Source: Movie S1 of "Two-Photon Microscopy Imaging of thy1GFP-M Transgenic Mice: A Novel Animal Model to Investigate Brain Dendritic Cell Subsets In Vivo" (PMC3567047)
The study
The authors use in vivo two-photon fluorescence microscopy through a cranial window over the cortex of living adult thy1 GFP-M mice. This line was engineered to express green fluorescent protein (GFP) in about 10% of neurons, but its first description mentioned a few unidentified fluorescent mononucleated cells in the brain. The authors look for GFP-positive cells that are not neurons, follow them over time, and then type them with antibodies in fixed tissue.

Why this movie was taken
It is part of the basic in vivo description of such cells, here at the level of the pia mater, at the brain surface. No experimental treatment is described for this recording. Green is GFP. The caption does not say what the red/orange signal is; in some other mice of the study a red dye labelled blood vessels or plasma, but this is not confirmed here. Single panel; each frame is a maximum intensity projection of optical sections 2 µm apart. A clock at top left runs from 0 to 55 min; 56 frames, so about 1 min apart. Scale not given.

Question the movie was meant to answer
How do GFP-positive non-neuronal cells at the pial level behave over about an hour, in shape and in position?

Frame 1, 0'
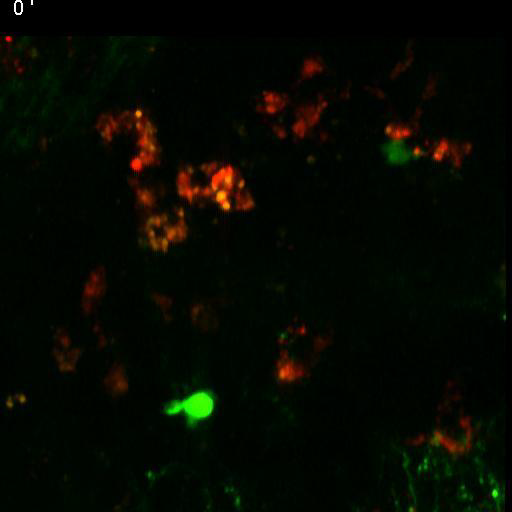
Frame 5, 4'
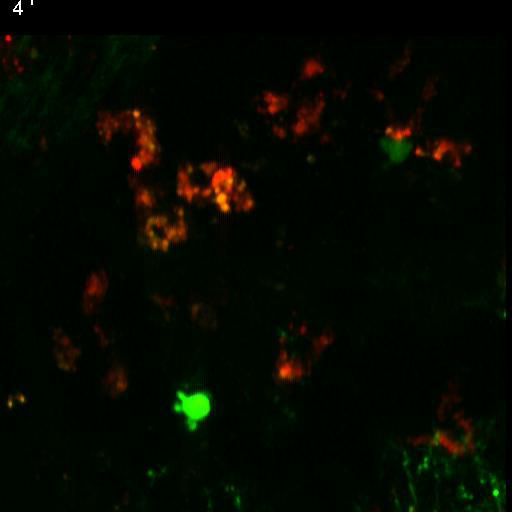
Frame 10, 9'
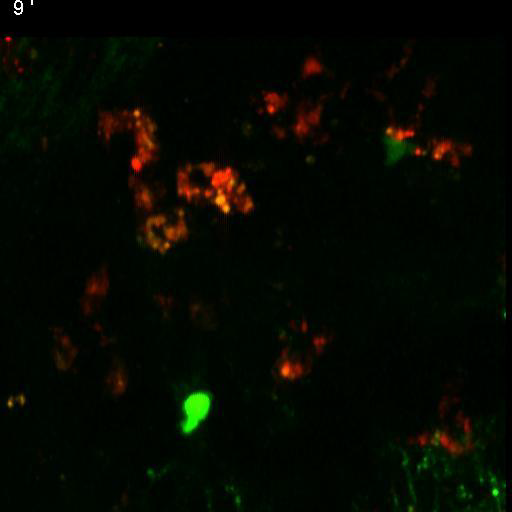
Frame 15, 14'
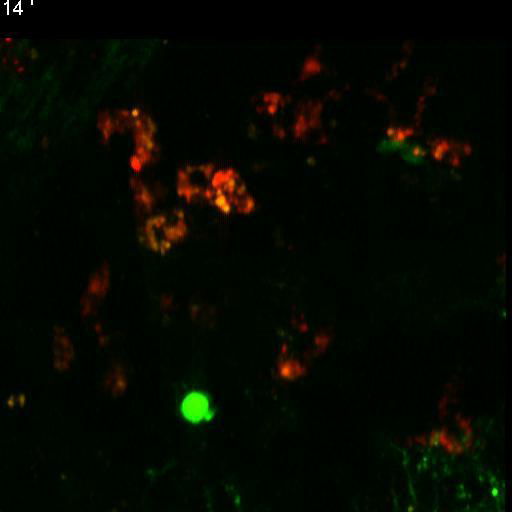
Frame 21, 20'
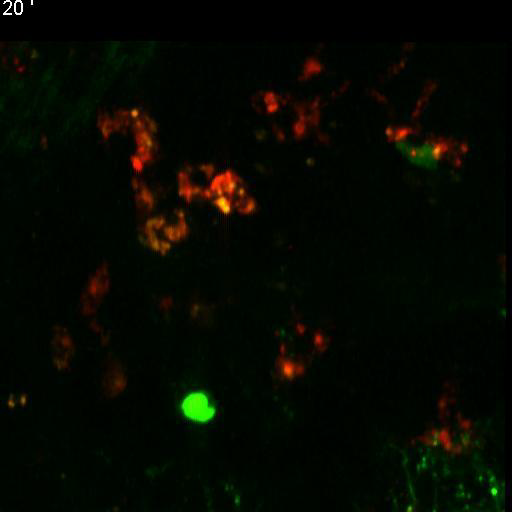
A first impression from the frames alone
A cell that keeps forming and withdrawing protrusions for 55 minutes but does not travel. Frames show a long process at 0', several short processes at 3' to 4', a thick process at 9', a near-sphere with a bud at 14', a broad lobe at 20', pointed processes at 22' and 51', and a boxy outline at 55'. The body stays at one site relative to the granular cells. Amoeboid leukocytes usually convert such protrusions into steps (established knowledge). Activity without displacement suggests a tethered or confined cell, or one that cannot stabilise a front (inference). It would suit local surveillance, but cell type is unknown.

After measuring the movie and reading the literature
Immune-like cell probes in place without travelling
One bright green immune-like cell on a living mouse's brain surface kept pushing out and pulling back small arms for 55 minutes while its body stayed in one spot, which the source paper already shows and a later study saw in similar cells.

Untested here: attachment, movement in depth and the identity of this cell. What follows counts one cell in one movie.

A brilliant green cell on the mouse brain surface puts out arms for almost an hour and goes nowhere. That observation is right. First comes one long process to the left; then three short ones; then a new process that grows downwards and thickens; later a side bud, a lobe and short points. Reach peaks at 35 px against an edge at about 15 px. At a 4 px cut there are 13 episodes; a rigid jittered copy of the same cell gives none. The body centre shifts under 5 px, about 0.15 of a diameter, and displacement levels off with time. Fixed landmarks drift as much. Tracking does find travel where it exists, in Movies S3 and S4.

The activity is not even. Both long episodes lie within the first 13 frames; the 11 later ones are stubs of at most 7 px. Change of state, chance, light or anaesthesia could each explain this in a single cell.

The interpretation is only partly supported. Local probing by a sessile leukocyte fits. 'Tethered' or 'unable to stabilise a front' goes beyond the pixels. Cells that the authors take as floating in cerebrospinal fluid appear in one frame only while this cell stays, which makes some attachment plausible, but that is inference. The premise that such protrusions usually become steps is too general: sessile dendritic cells are well known.

The paper already holds the finding. Fig 1A shows this cell four times in one place with different outlines, just above the pia; Fig 1C and 1D show two more cells remodelling near one site for 75 and 120 minutes. The text calls meningeal cells mainly sessile and uses 'probing' for cells in the cortex. A later study saw constant extension and retraction of processes in meningeal CD11c+ cells of uninfected mice. No other movie repeats it cleanly; Movie S4 is only suggestive.

Identity stays open. Most meningeal GFP+ cells in sections carry dendritic-cell markers, but this cell was not typed, and its 6-7 µm by the figure's bar also fits the small CD11b+ cells called monocytes.

A side result: the panel with floating cells is labelled 45', while movie and caption say 25'.

Verdict: real, measured, ordinary for its class and already shown by the authors. Raw stacks, hours of imaging and staining of the same cell would settle depth, attachment and identity.

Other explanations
The list mixes identity and behaviour, so the figures do not add up to one. 
1. Identity: monocyte about 35%, lymphocyte about 10%, other 10%. For: small round body; GFP found in these blood cells by flow cytometry. Against: marker counts favour antigen-presenting cells. 
2. Pause between migratory bouts: about 30%, compatible with the main reading. For: long processes fade. Against: displacement plateaus to a 40 min lag. Needs hours of film; not testable. 
3. Hidden movement in depth: about 10%. For: maximum projection, saturation. Against: stable core area, narrow dura-pia gap. Needs raw stacks; not testable. 
4. Activity falling because of laser, anaesthesia or temperature: about 15%. For: both long processes fall in the first 13 frames. Against: stubs persist and the largest late one (7 px) is at 53-54'. Not testable with one cell. 
5. Registration, noise or display artefact: under 3%. A rigid jittered copy gives no episodes; had registration locked onto the cell, landmarks would carry its travel, but they drift under 5 px.

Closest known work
PMC3567047 (opened, source): the same cell and behaviour. Left as new: only numbers for this cell and the early fade of long processes (1 cell). 
PMC4400075 (opened at passages), nearest outside paper: in uninfected CD11c-EYFP mice most meningeal CD11c+ cells had 'irregular shape and constant extension and retraction of processes'; a few were spherical. Same: steady-state meninges, protrusive cells, two-photon. Differs: mainly dura and vessel-associated, other reporter, thinned skull. 
PMC2583051 (opened at passages): Langerhans cells sessile (under 2 µm/min); dermal dendritic cells crawl at 3.7 µm/min and turn stationary with flexible processes after parasites arrive. Same: protrusion without displacement. Differs: skin. 
PMC4366375 (opening only, not opened): tracheal dendritic cells migrate minimally in steady state.

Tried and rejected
Frame-to-frame mask overlap as activity: static granules score as high. Whole-mask centroid as position: dragged by long processes (range 6.6 x 8.0 px). Landmark correction: weak, landmarks move in different directions. Fluorescence as depth: body clipped. Movie S4 left cell: track lost after 13 frames. Movie S4 lower cell as a clean repeat: rejected, it shifts about a diameter and the landmark also wanders. The raw count of 20 episodes: replaced by a threshold series, since counts fall to 2 as the cut rises. Searches on perivascular macrophages and CSF leukocyte adhesion: no closer match.

